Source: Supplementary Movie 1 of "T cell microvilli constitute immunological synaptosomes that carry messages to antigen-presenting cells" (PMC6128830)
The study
The authors ask what the microvilli, the thin actin-filled finger-like projections on the T cell surface, do during T cell activation. They follow them by electron microscopy and by live fluorescence imaging of T cells on activating surfaces or with antigen-presenting cells.

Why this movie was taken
Electron microscopy cannot follow microvilli in living cells, so the authors used a fluorescent probe. Jurkat T cells (a human T cell line) expressing V5G, the membrane protein Vstm5 fused to GFP and used as a marker of microvilli, were placed on coverglass coated with anti-CD3 antibody, which stimulates the T cell receptor. One panel, shown in greyscale; brighter means more V5G signal. Imaging is by TIRF microscopy, which shows mainly what lies close to the glass. The legend gives one image every 12 s for 30 min, but the file has about 252 distinct frames, more than that would give, so exact frame times are unsure. No clock or scale bar is visible in the frames supplied.

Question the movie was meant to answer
How do the V5G-labelled microvilli of T cells behave over time on a stimulating surface?

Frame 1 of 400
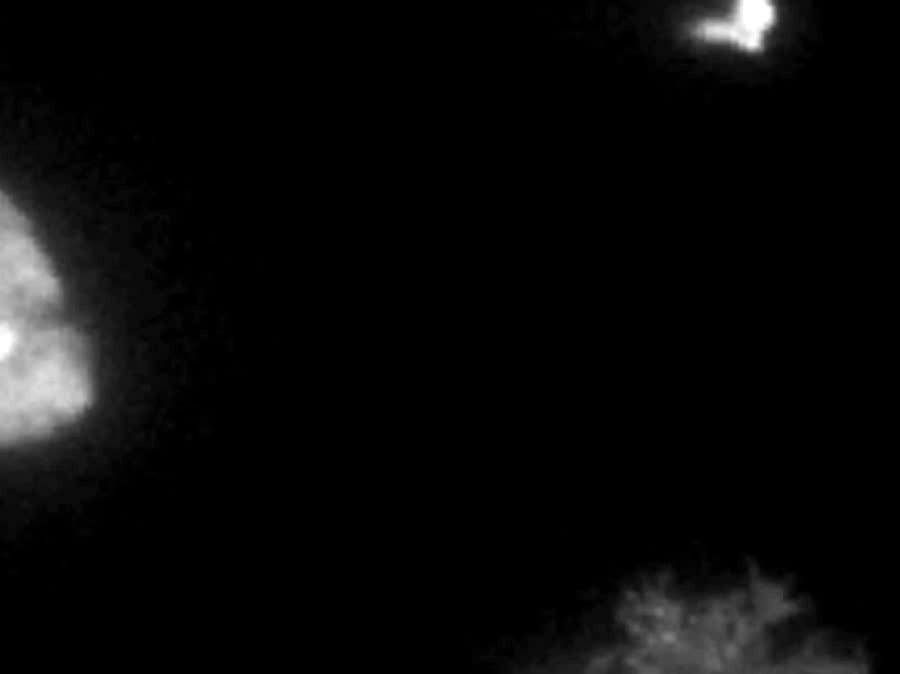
Jurkat T cells carry microvilli, finger-like projections of membrane around bundled actin that hold the cell body off a surface and usually touch it first. In other work, T cell receptors concentrate on these projections, so they probably act as the cell's sensors. Here the glass carries anti-CD3, which binds the receptor complex and imitates antigen, but everywhere and without a partner cell. Receptor signalling normally drives actin polymerisation at the cell edge, so the T cell flattens and spreads, while retrograde actin flow and myosin carry receptors toward the contact centre. V5G marks microvillar membrane, and TIRF shows it only near the glass, so the movie can test whether microvilli persist, move, collapse or leave material behind during stimulation.

At the start, parts of three cells or contacts show at the margins, and they differ. One cell already has a broad, fairly even footprint with a smooth outline, so it is probably well spread. Another is dimmer, with a ragged fringe of fine spikes and a mottled underside, as expected if separate microvilli touch the glass. The third signal is compact and very bright, with a short arm; its identity is unclear. The glass between them carries no detectable V5G: no cell has landed there, and no labelled membrane has been left.

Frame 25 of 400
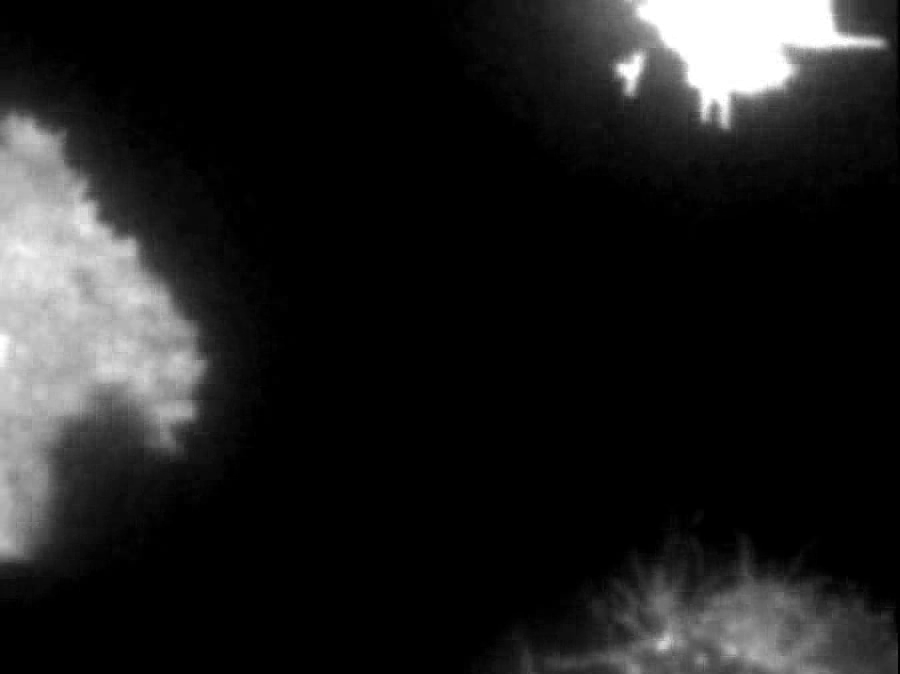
The T cells are spreading on anti-CD3, probably because receptor signalling drives branched actin polymerisation at their margins. The compact bright signal now reads as an early cell contact: it grew into a broad footprint with spikes, one of them a long projection that persisted as the body spread. Small V5G patches appeared ahead of this cell's edge and then enlarged. They are probably protrusion parts touching the glass, with their connections above the TIRF layer, though detached membrane isn't excluded; saturation hides the interior.

The smooth-edged cell wasn't fully spread, as I suggested earlier. Its margin advanced in lobes, filled one notch, and by now has a serrated front and a new bay between two lobes, where membrane either hasn't reached the glass or has lifted off it.

The dim cell advances least but extends finer, longer radial projections, with bright V5G spots behind them, possibly microvillar tips or clusters. No clear inward transport or trail of shed membrane is visible yet.

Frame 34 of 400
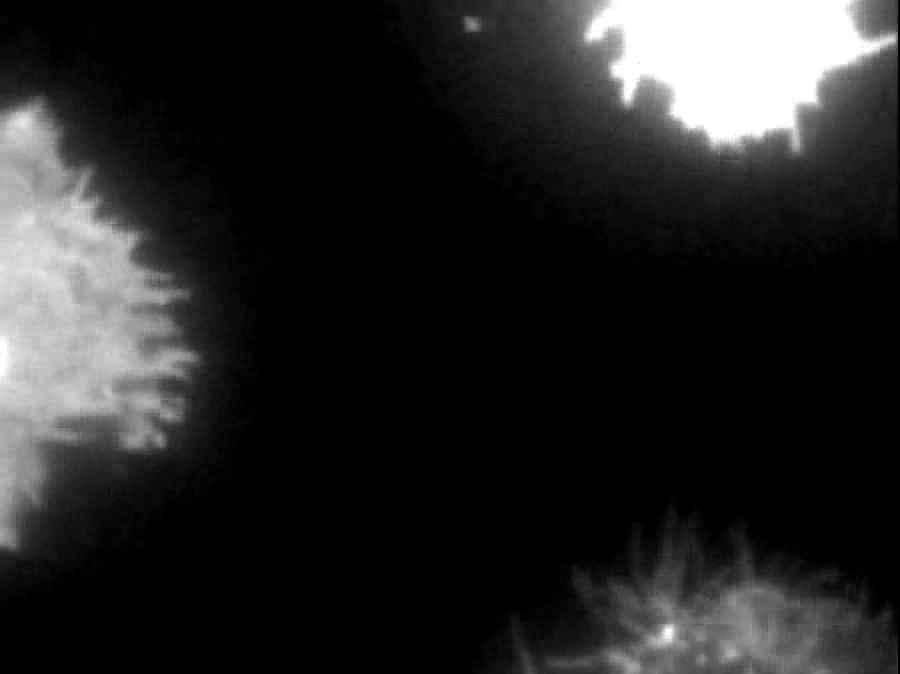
The T cells have diverged: one is still spreading, while another has stopped advancing and its margin is splitting into fingers. In the very bright cell, two neighbouring projections were swallowed by a broad lobe, and the separate V5G patch was then joined by the advancing footprint. That favours the patch having been a protrusion touching down ahead of the body, though the edge could also have overrun a fragment. A faint new V5G spot has appeared farther out, with no visible link to the cell.

In the formerly smooth-edged cell, dark slots cut inward while the finger tips stayed near the old margin. Membrane between the fingers has therefore probably retracted or lifted, leaving adherent, possibly actin-supported strips, rather than microvilli growing outward. Part of its bay refilled, so contact is still being remade.

The dim cell's radial projections are clearer and longer, and one V5G spot behind them brightened almost in place: local clustering or closer contact, without obvious inward transport.

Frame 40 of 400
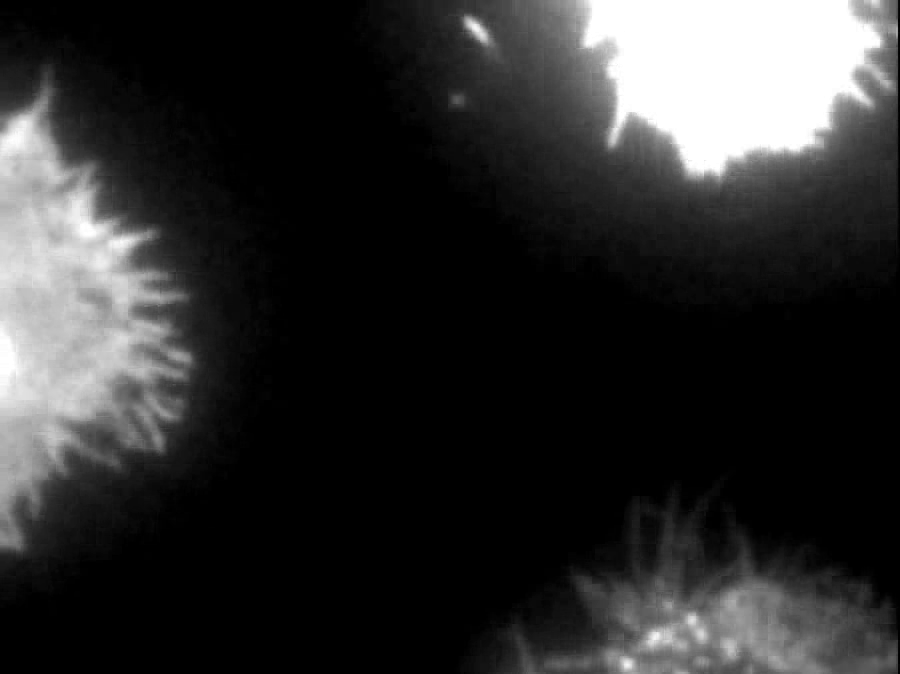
The T cells keep remodelling their contacts, and the formerly smooth-edged cell now has fingers around most of its visible margin. Along its front, finger tips stay near the old edge while the gaps deepen, again suggesting that membrane between adherent strips withdraws or lifts. At one corner, however, a thin projection extends beyond the old margin, so my retraction account was too general: this cell also makes new protrusions, probably by actin polymerisation.

The very bright cell is still spreading: a lobe advances and overtakes a spike, another spike lengthens, and its long projection gives way to shorter ones. The isolated V5G spot has become a short rod, with a second faint spot nearby. A microvillus settling along the glass would explain this, but a detached fragment or an unseen cell remains possible.

Beneath the dim cell, one dominant V5G spot is replaced by a cluster of many, while its radial projections lengthen. More microvillar tips probably now touch the glass, though local clustering or vesicles could contribute.

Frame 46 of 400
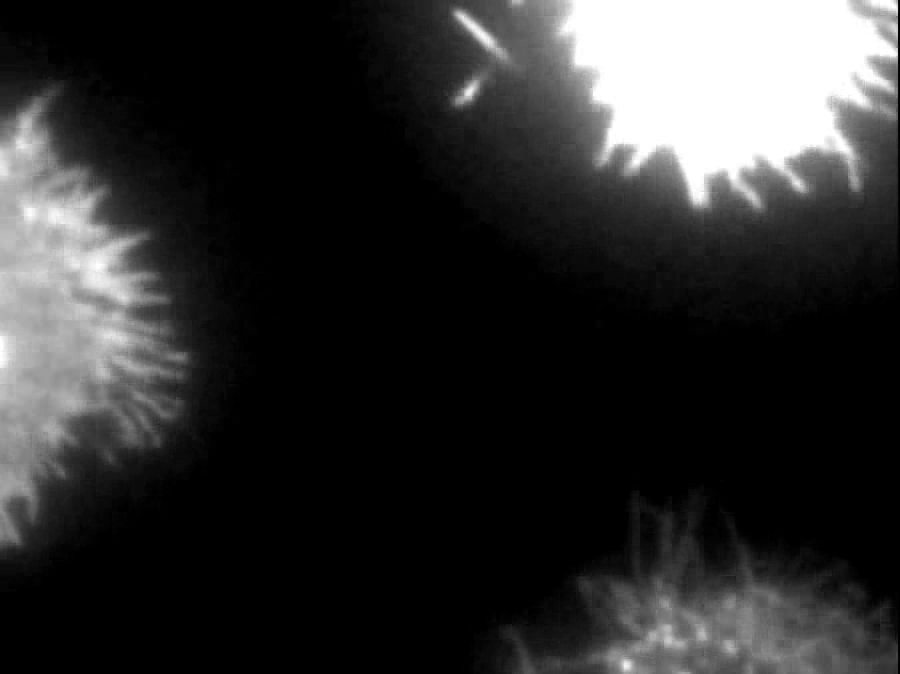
The very bright T cell now builds spikes along its leading margin, and two of them show how a protrusion joins the contact. A faint V5G spot and a short rod first appear just ahead of the edge, and by now spikes attached to the footprint occupy both places. That favours tips touching the glass before their shafts settle, though the footprint could also have advanced to meet them. Nearby, a blunt lobe has tapered to a point and reaches farther out, probably pushed by bundled actin.

The isolated rod has lengthened, and the fainter spot beside it has become a second rod. Both now converge on the side facing the bright cell, which makes growing or settling protrusions more likely than inert fragments, although no link is visible.

In the formerly smooth-edged cell, fingers stay near the old limit while the lower bay deepens, so membrane there is still retracting or lifting. The dim cell's V5G cluster looks fainter without clear inward movement, but the fingered cell dims by about as much over the same steps, so this is probably a shared change in how deeply TIRF reaches rather than tips leaving the glass.

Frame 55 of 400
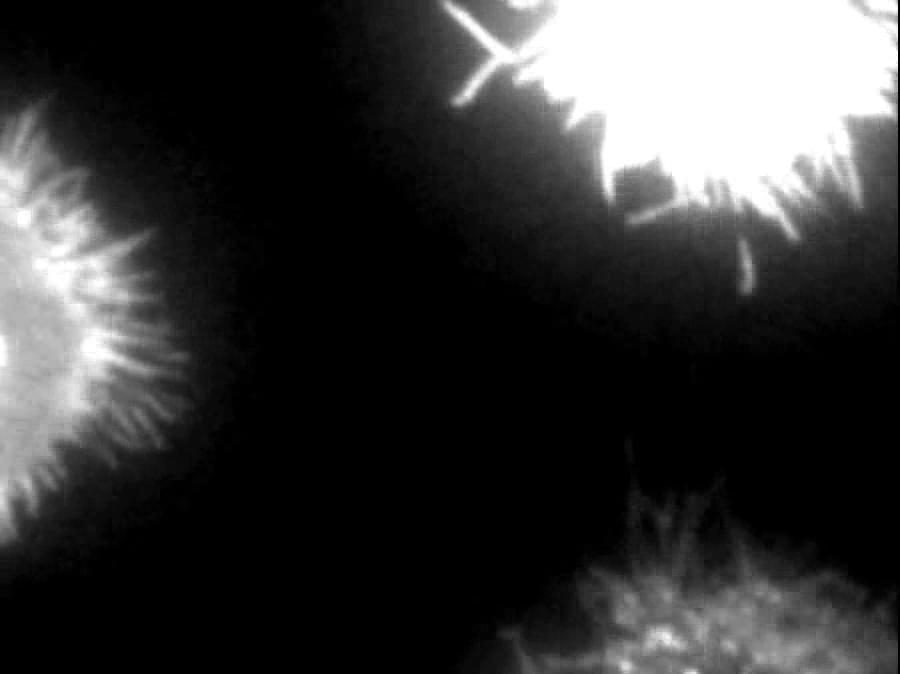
The very bright T cell is now linked to the two converging rods: its spiked margin reached their meeting point, forming a Y-shaped extension. They are therefore probably protrusions of this cell with shafts that had been above the TIRF layer, although the edge could have grown out to meet them. A new rod then appeared ahead of another part of the margin at almost full length, more like a microvillus settling on the glass than one slowly growing. No link is visible yet, so a detached piece remains possible. Nearby, the tapered spike lengthened and then faded, and two spikes briefly enclosed a pocket that later opened, so contacts are also lost.

The fingered cell now has a smoother, more uniform interior bounded by a V5G-rich band at the finger bases. Folded membrane may be gathering there as the centre flattens, perhaps where actin flow slows; actin isn't labelled. Finger tips mostly hold their positions.

The dim cell sends one thin projection clearly farther out.

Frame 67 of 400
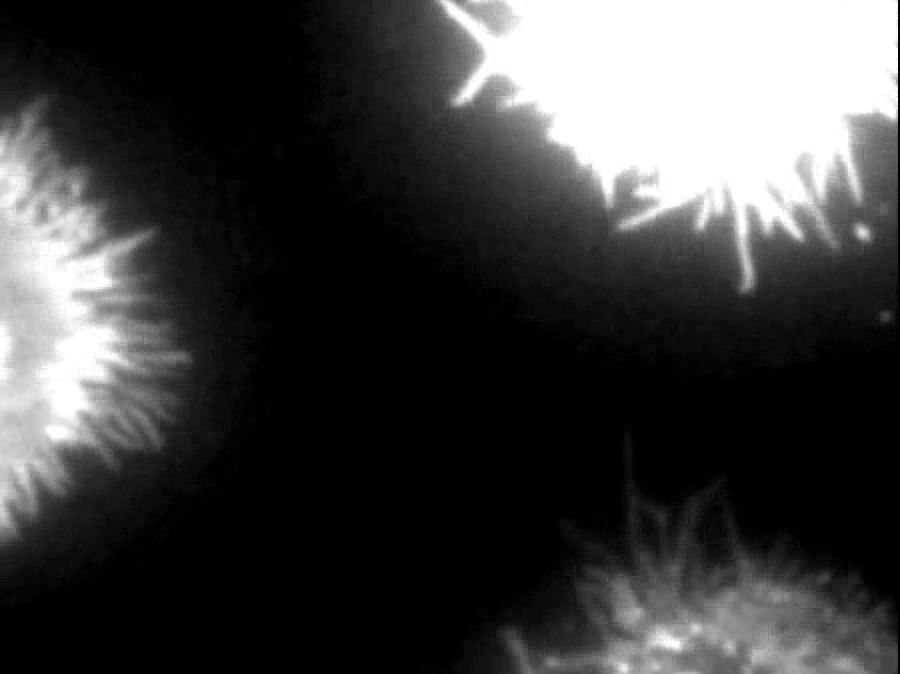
The very bright T cell brings its isolated rod into the contact, and the order of events favours a microvillus settling on the glass. The outer tip held its place while V5G filled the gap back to the footprint, whose edge there barely advanced. A fragment would more likely have stayed separate or been overrun, so I now read the rod as a protrusion of this cell whose shaft came down after its tip. Elsewhere its margin filled notches, and short projections grew or settled into the open pocket. New spots have appeared beyond its spikes, one of them brightening in place; they may be the next tips touching down, but no links show yet.

The fingered cell's V5G-rich band has brightened and thickened inward while most finger tips hold position. Membrane or microvilli probably gather at the finger bases, or move closer to the glass, though a slight focus shift could contribute.

The dim cell keeps its long thin projections, some clearer now, without visible shedding.

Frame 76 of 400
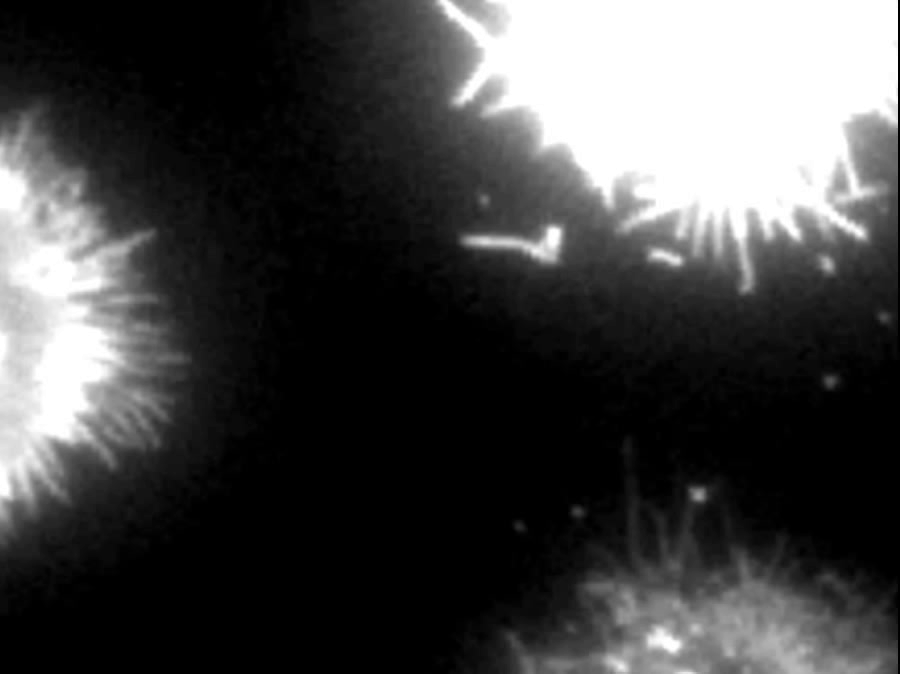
V5G-labelled membrane is now turning up on bare glass in many places, and simple tip-first touchdown explains it less well. Ahead of the very bright cell, a spot and a short rod appeared abruptly. The spot then gained a long bent arm, almost at full length in one step and pointing away from the cell: too sudden for steady growth, more like a filament settling onto anti-CD3. Several spots also landed farther off. Most show no link, so detached microvillar pieces, perhaps from the bright cell, are now a serious possibility, though shafts above the TIRF layer could still connect some. One is different: it sits at the end of a thin projection of the dim cell, yet far outshines it, so either that projection's tip has pressed onto the glass or a brighter piece has landed against it.

The bright cell still fits the earlier account elsewhere: a spike reached the spot beyond its margin, and a row of parallel spikes lengthened. The fingered cell's inner band keeps brightening while its fingers thin, so membrane probably gathers at their bases. The dim cell's projections fade slightly.

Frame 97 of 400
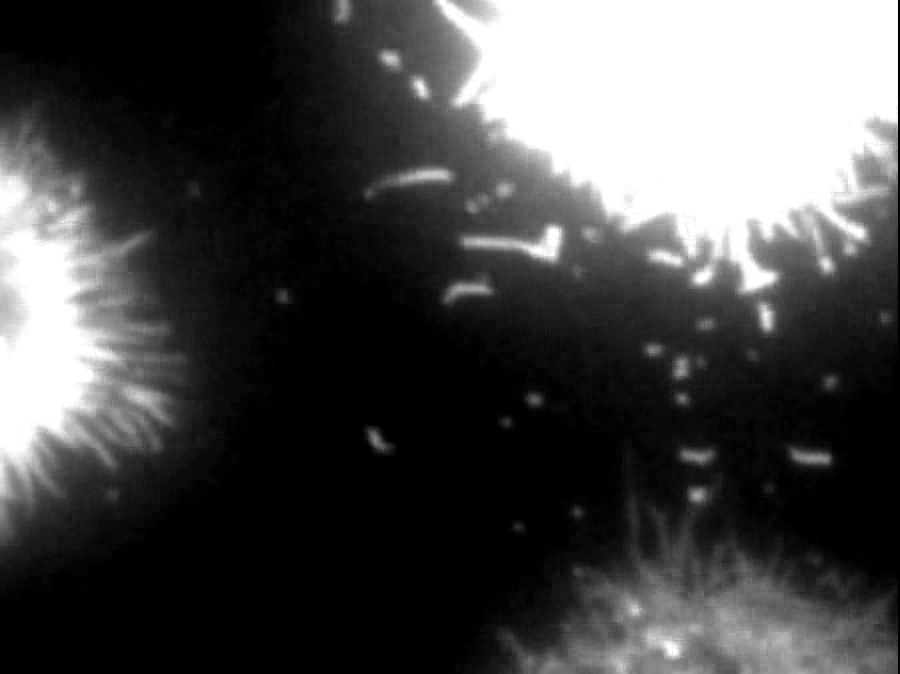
Detached, microvillus-like membrane pieces now seem the best explanation for most of the new V5G signal. Spots, short rods and a long curved filament appear on bare glass at nearly full size within one step, then hold their position and shape. They accumulate around the bright cell, and some lie far from any cell, with no visible link. Pieces drifting above the TIRF layer until anti-CD3 captures them would fit; attached shafts out of view would not easily explain so many distant, fixed pieces. The bright cell is the likeliest source, but no projection visibly breaks off.

At that cell's margin, one spike abruptly gains a broad foot and its neighbour a bright end. Landing pieces could cause this too, so my earlier case for rods as settling protrusions is weaker. Notches between spikes keep filling.

In the fingered cell, the inner V5G band thickens around a dimmer centre while its fingers hold. The dim cell keeps its projections.

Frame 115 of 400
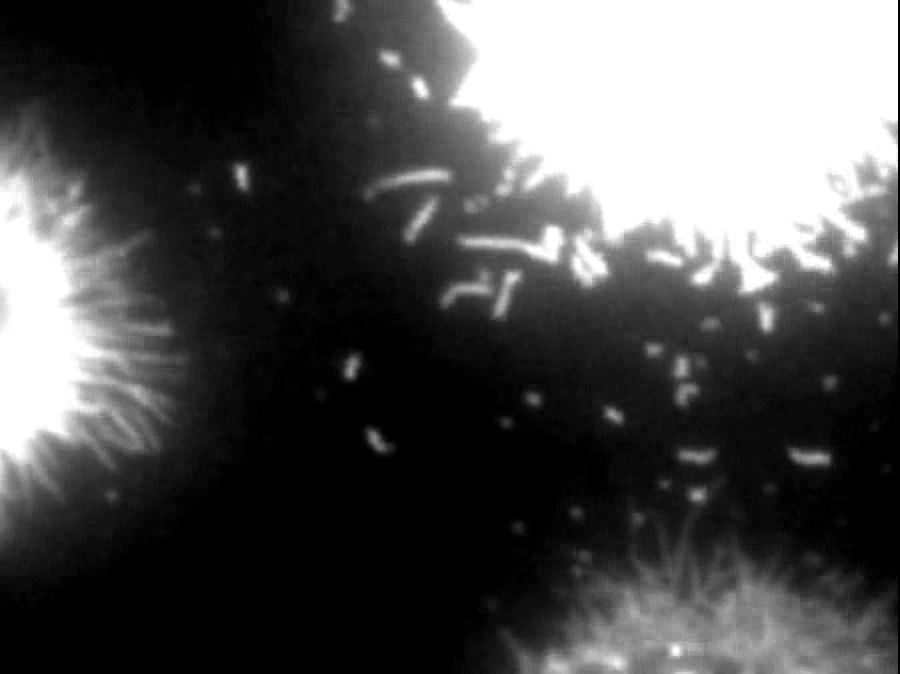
Microvillus-like membrane pieces keep accumulating on the anti-CD3 glass, and those already there stay fixed in place and shape. This favours firm capture, probably by receptor complexes in their membrane binding the antibody. Several straight rods of similar length appear abruptly between the bright and fingered cells, some far from either. A distant spot instead brightens and lengthens in two steps, as if one end attached before the rest. Close to the bright cell, a spot becomes a folded loop, and another deposit gains a hook; each could be one bending filament or several landing together. The source remains unproven, since no projection visibly breaks off.

The bright cell's margin keeps filling notches and joining spikes, so nearby deposits and attached microvilli are hard to separate. The fingered cell's dim centre shrinks as its V5G-rich band extends inward, while its fingers persist. The dim cell's longest projection largely disappears, leaving a faint spot near its path: retraction, lifting or breakage are all possible.

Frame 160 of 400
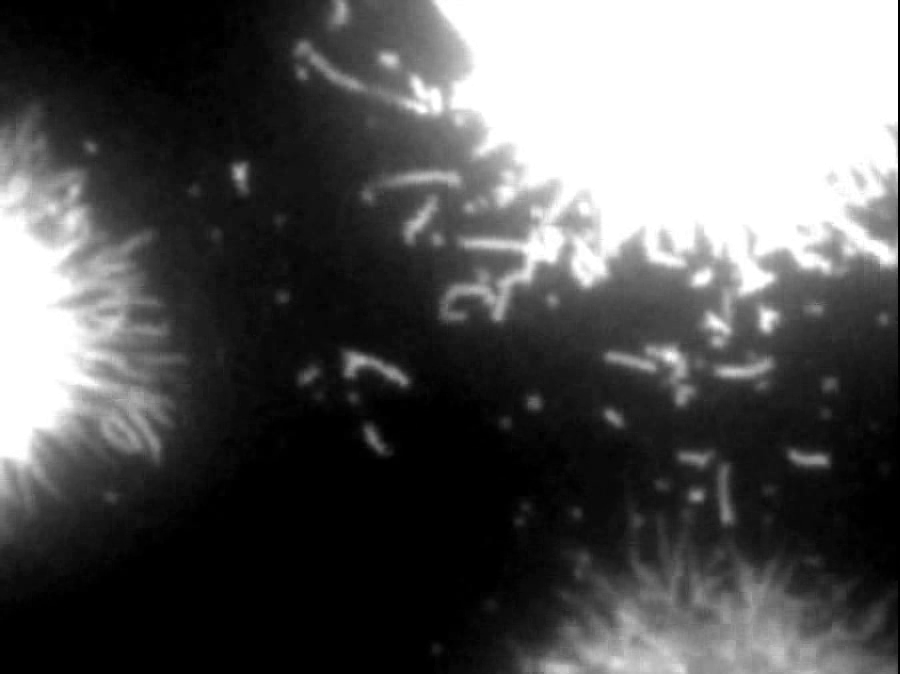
The bright T cell has largely stopped spreading, yet membrane filaments keep arriving on the anti-CD3 glass around it. Deposition therefore doesn't depend on an advancing edge. Much of the new material is long, appears within one step, and often touches earlier deposits: a bent bridge joins a rod to a brighter deposit, filaments extend from or beside existing spots, and the folded piece gains a further curl. Filaments may be captured at one end and then laid down along their length, though separate pieces could also land together.

One case weakens my emphasis on free pieces. A short rod appeared beside the deposits at the bright cell's corner, and one step later a long curved filament ran outward from it, ending beside, but not joined to, an older spot. Its outer end then curled slightly. The part nearest the cell touched first, so an attached projection or membrane tether laid down from base to tip would explain this; a free filament caught at that end remains possible.

The fingered cell's centre is now as bright as its band, both beyond what the image can resolve, while its fingers persist. Beneath the dim cell, the bright V5G spots fade into a diffuse signal, probably through lifting or dispersal. A rod lands at full length just ahead of one of its faint spikes, far brighter than its projections; whether the two are joined isn't yet clear.

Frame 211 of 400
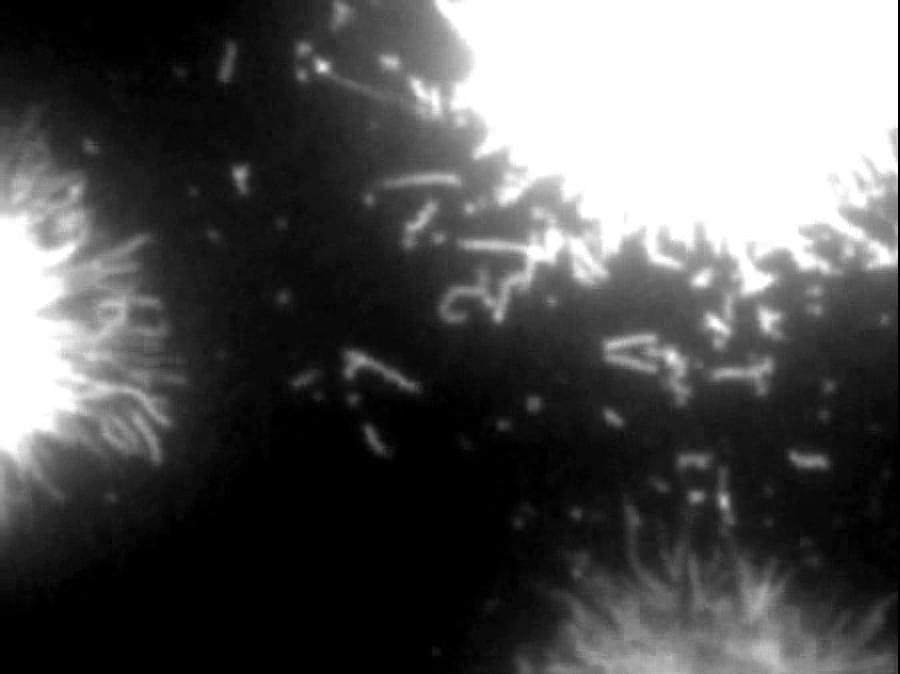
The filament running from the bright T cell's corner is breaking up into a bead on a thin thread, the clearest sign so far of how microvillar membrane could be left behind. A bright V5G bead formed near its outer end within a few steps, the stretch beyond faded and left its tip as a separate spot, and the curved part toward the cell became a faint, straight line. Straightening suggests a tether pulled taut between the cell and anti-CD3-held membrane, with membrane pooling into the bead, as in pearling or budding. This supports an attached projection over a free piece here, although partial lifting could also dim the line, and the thread hasn't visibly parted.

A rod beyond the dim cell also thins around a bright bead, so my view of deposits as fixed in shape was too strong. A faint thread now joins its near end to one of the dim cell's spikes, so it may be that cell's own projection under tension, not a free piece. Capture continues but has slowed, to about 10 new pieces on open glass where the previous, slightly shorter interval brought 26: a distant rod arrives, and another lands beside an existing rod, forming a V. Most other deposits persist.

The fingered cell's gaps deepen between bundling fingers, while the dim cell extends or lays down a longer projection.

